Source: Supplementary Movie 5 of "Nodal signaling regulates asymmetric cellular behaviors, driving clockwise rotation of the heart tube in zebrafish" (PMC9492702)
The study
The authors film living zebrafish embryos while the flat cardiac disc, made by fusion of the left and right heart primordia, becomes a tube. They track individual heart muscle cells and test what left-sided Nodal signalling does in them.

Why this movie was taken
It compares the two primordia in an embryo without morpholino injection. The transgene Tg(myl7:EGFP-CAAX) puts membrane-targeted GFP in myocardial cells only (shown in grey). Cells were coloured afterwards by origin: magenta, left primordium; green, right primordium. Only anterior parts are coloured. Coloured dots appear to be the manual tracking marks of single cells; the different shades probably separate rows of cells (not stated for this movie). Single panel, a volume-rendered confocal stack; related images are dorsal views with anterior up, from recordings begun at 19–20 h post-fertilization. Stacks were taken every 10 min, but far fewer time points are shown here. The clock (top right) is h:min from the start of recording. The file opens with a title card. No scale bar is visible in the frames supplied.

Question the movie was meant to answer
How do the shape, extent and position of the coloured left and right regions change over time, and how do the two sides compare?

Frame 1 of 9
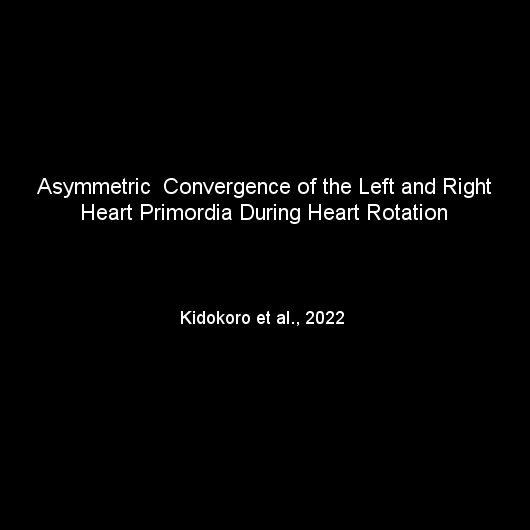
The zebrafish heart begins as two sheets of myocardial precursors, one on each side of the embryo, that move to the midline and fuse into a flat disc. The disc is a polarized epithelium surrounding the endocardial precursors. From other work, its cells then move anteriorly and to the left while the disc rotates clockwise in dorsal view. Its left half becomes the dorsal side of the tube and its posterior half the tube's left side, while the rim supplies the venous end and the centre the arterial end (PMC8230053). Nodal (Southpaw) from the left lateral plate mesoderm acts on the left cardiac cells and raises their migration speed (PMC3554567). Tube formation also requires the sheet to narrow and lengthen, which cells could achieve by exchanging neighbours, changing shape or migrating at different speeds.

In this uninjected embryo, Nodal signalling should be intact. Membrane GFP driven by myl7 outlines only the myocardial cells, and the assigned left and right origins let us ask whether the anterior parts of the two primordia deform alike or differently.

This frame is only the title card, so it shows no cells and the heart's starting state is still unknown. Its words "asymmetric convergence" and "heart rotation" are the authors' conclusion, to be checked against the frames that follow; recording probably starts around the disc stage.

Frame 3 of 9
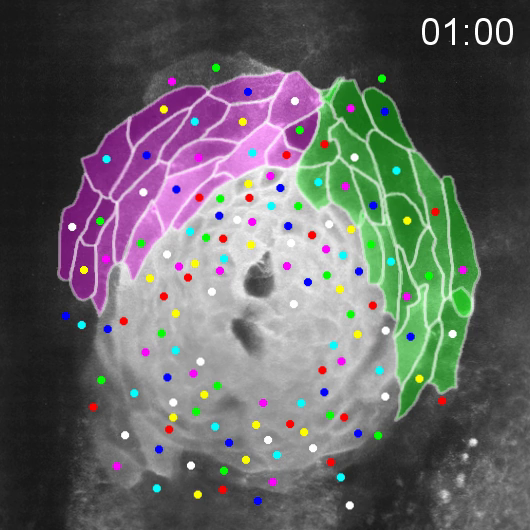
By one hour, the left and right primordia have already joined into a continuous, roughly circular myocardial sheet, confirming that this is the disc stage. Two unlabelled gaps remain near its centre. They are probably the unclosed opening of the disc, where any endocardial cells would be invisible because myl7 marks only myocardium.

The outlined cells form a peripheral band several cells deep around the smaller, more crowded central cells. From other work, the periphery is mostly atrial and the centre ventricular. Many peripheral cells are elongated along the circumference. The two coloured bands start as an almost matched pair of long, curved sheets, equal in area and width and within a few per cent in length, which makes their later shapes comparable.

The seam between them is not on the midline of the disc: left cells cap the anterior edge and meet the right cells to the right of the central gaps. That fits an early clockwise turn. The right band's more posterior end says less, because the authors chose where colouring stops. With no earlier cell image, neither movement nor convergence can yet be shown.

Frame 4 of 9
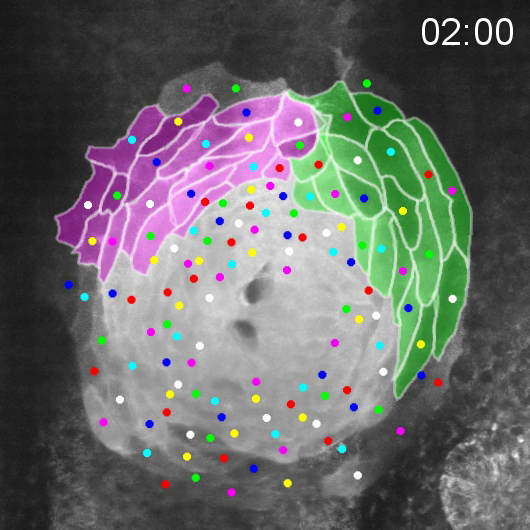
Over this hour the disc compacts rather than clearly rotating. Lateral left cells and posterior right cells advance anteriorly, while cells at the anterior edge shift back about as far as the left flank advances, so each band shortens along the circumference by roughly a tenth. The posterior rim also moves inward and the two central gaps shrink, consistent with the disc closing. Several marked inner cells, mostly to the right of and posterior to the gaps, drop out of the tracking. Cells there may already be turning out of view, and cells curling out of the imaging plane could add to the apparent shortening.

The right band shears as it shortens. One long peripheral cell moves more than twice as far as the rim cells on either side and ends beside the cell formerly ahead of it. As outer cells catch up, the right band deepens by about a tenth, while the left band does not. Unequal migration speeds and neighbour rearrangement thus reshape the sheet. Several left cells become slimmer, and the outer left margin turns jagged, perhaps reflecting protrusive edges.

At the seam, a right cell extends a thin process along the anterior margin of a left cell. The earlier hint of a clockwise turn gains no support: in such a turn the right flank should lag, yet it advances more than the left. Convergence is still not clearly stronger on either side.

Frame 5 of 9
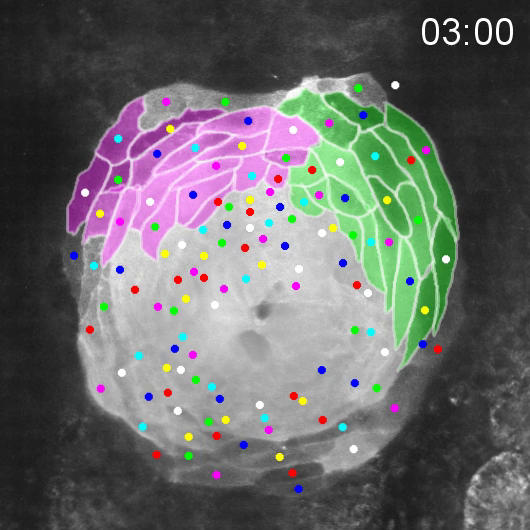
The disc is starting to separate its future poles. Cells of both flanks and the posterior rim advance anteriorly, while those of the anterior edge shift left and slightly back. The central gaps and neighbouring inner cells move the other way, posteriorly and slightly right. Since the rim is mostly future atrium and the centre ventricle, this offset probably begins the venous-arterial axis of the tube.

On the right, the outermost row moves fastest: its leading cell passes the cell just inside it, while its spacing from the next cell behind barely changes. Rows therefore slip past one another, with trailing cells drawn into long tapers. Right cells near the seam shift left. The right flank advances about twice as far as the left, the opposite of what simple clockwise rotation would give.

Both bands shorten along the rim by roughly a tenth. Neither gains depth from rim to centre, so this shortening is not yet balanced by widening within the plane, and tissue tilt or thickening could contribute. Convergence still differs little between sides. One central gap narrows, but the other becomes broader and fainter, so closure is uneven. More marked inner cells to the right of and posterior to the gaps drop out of view.

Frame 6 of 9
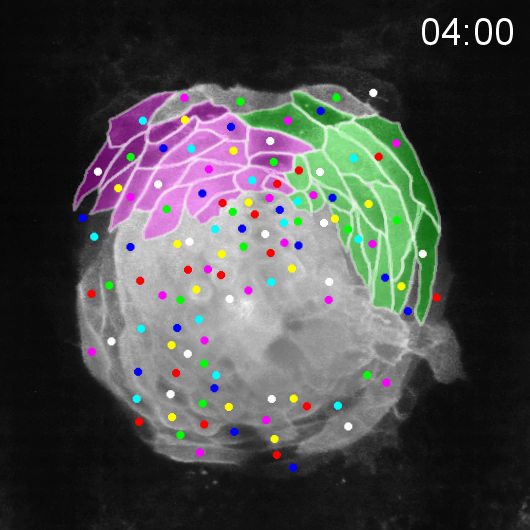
Convergence now becomes visibly unequal. The left band's outer cells crowd together as its lateral cells advance anteriorly and rightward while its seam cells are carried left, shortening the outer row by about a sixth. The band keeps its depth and becomes stubbier. The right rim row keeps its length while sliding left; the rows inside it shorten by about a tenth to a fifth and the band thins by about a tenth. The left-right difference is therefore strongest at the rim. This fits Nodal-enhanced convergence on the left, though one embryo cannot test cause and tilt may contribute.

Central, mostly ventricular cells now move right about three times as far as in the previous hour, as far as the left flank travels. At the anterior seam, rim cells go the opposite way: the right cell that had reached over its left neighbour slides leftward along the margin and now touches the next left cell, while the inner seam moves much less. Rim and centre are shearing apart, as expected if the arterial apex is tilting to the right (PMC8230053) while the future venous end narrows.

The loss of marked cells now reaches the right-posterior margin, where a fold-like edge appears and a process of myocardium juts outward. Other studies describe involution beginning on the right side of the disc; it may be under way here, but is not seen directly.

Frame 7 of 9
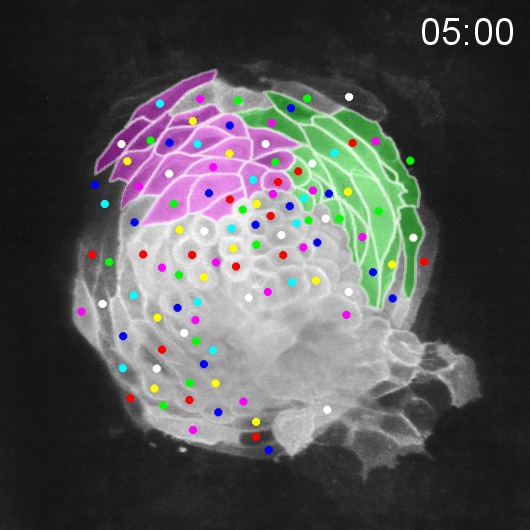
The disc now turns slightly as it converges. Posterior cells stream anteriorly and leftward, left-flank cells run anteriorly and rightward, and central, mostly ventricular cells keep shifting right. Together the tracked cells turn clockwise by only about 3-4 degrees this hour, so support for rotation is partial, and rightward tilting of the apex would add to it. The right rim does not join in: its cells sweep anteriorly and leftward. They travel nearly as fast as the left flank but advance anteriorly only about half as far.

That difference feeds the asymmetry. Left flank cells run up behind nearly stationary cells by the seam, so their outer row shortens by roughly another sixth while the band's depth is kept or slightly increased. The right rim's leading cells keep moving left ahead of those behind, so the row slides along with little change in length, while the band as a whole thins by about another tenth. How movement is graded along each row therefore matters more here than its average speed. Nodal could set that difference, but the movie does not test it.

At the right-posterior margin more tracked cells are lost, and a ragged sheet of flat myocardial cells extends beyond the fold. Involution is now more plausible, with these cells probably a lower layer, though dorsal cells moving away could also have exposed them. The central gaps have largely faded.

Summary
The myocardial disc begins to become a tube as cells move by different amounts and exchange neighbours, so the sheet shortens along its rim while its future poles move apart. I followed cells from 1:00 to 5:00. At 1:00 the fused disc had two central gaps and two long, curved bands of left and right cells, nearly equal in size. By 2:00 both bands were shortening and right rim cells were slipping past inner rows. By 3:00 rim and central cells were moving in opposite directions, probably starting the venous-arterial axis. By 4:00 left outer cells were crowding together while the right rim kept its length, and central cells moved strongly right. By 5:00 posterior cells streamed anteriorly and left, left-flank cells ran anteriorly and rightward, and the tracked cells turned clockwise by only a few degrees. The right rim still moved against this turn. Marked cells dropped out first just right of and posterior to the centre, then at the right-posterior margin, which folded at 4:00–5:00, possibly involuting. No finished tube was seen.

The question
Mostly answered for this embryo. Both primordia converge, but into different shapes. Until 3:00 each band shortens by about 20%. From 3:00 to 5:00 the left shortens by nearly 30% more and keeps its depth, becoming a compact block; the right shortens by only about 13% more but thins by nearly a fifth, becoming a long, tapered arc. Each coloured area falls by about 40%, so tilt, curling or thickening must contribute besides rearrangement in the plane. Over the whole period the left outer row shortens by about 40% and the right rim by 20–30%, while inner rows shorten alike, by about 35–40%: the asymmetry lies at the rim. The left flank moves anteriorly and rightward; the right moves anteriorly and left. Left cells are not simply faster: the right flank is faster until 3:00, and the left flank's anterior advance exceeds it only afterwards. One embryo cannot test Nodal. In companion recordings the authors report that the asymmetry persists when the primordia stay unfused and is lost in southpaw morphants.

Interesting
1. Right rim cells slide past inner rows: one starts behind an inner neighbour and is ahead of it by 3:00. The rim may migrate actively, or the inner rows may lag. The slip is clear, the cause is not. Mosaic actin and cadherin reporters, with dominant-negative Rac in rim cells only, would test this.

2. The outermost myocardium is faint at 1:00 and distinct by 3:00, anteriorly but also on the left and posterior rim, while the centre does not brighten. Rim cells may be switching on myl7 later than the centre, or may have moved into better view. Confidence is moderate, and brightness cannot be compared after 3:00 because the display changes. Photoconverting a myl7-driven Kaede would separate old myocardium from new.

3. A process at 4:00 becomes a ragged sheet of flat cells beyond the right-posterior fold by 5:00. A similar sheet lies beyond the right-posterior, arterial end of another uninjected heart, and in a southpaw morphant it forms symmetrically at the posterior end. It is therefore probably a regular structure of the arterial end, placed on the right when left-right signalling is intact. Whether it is an involuted lower layer crawling on its substrate or cells left exposed remains open. Optical cross-sections with tracking through the fold, and local laser ablation, would distinguish these.

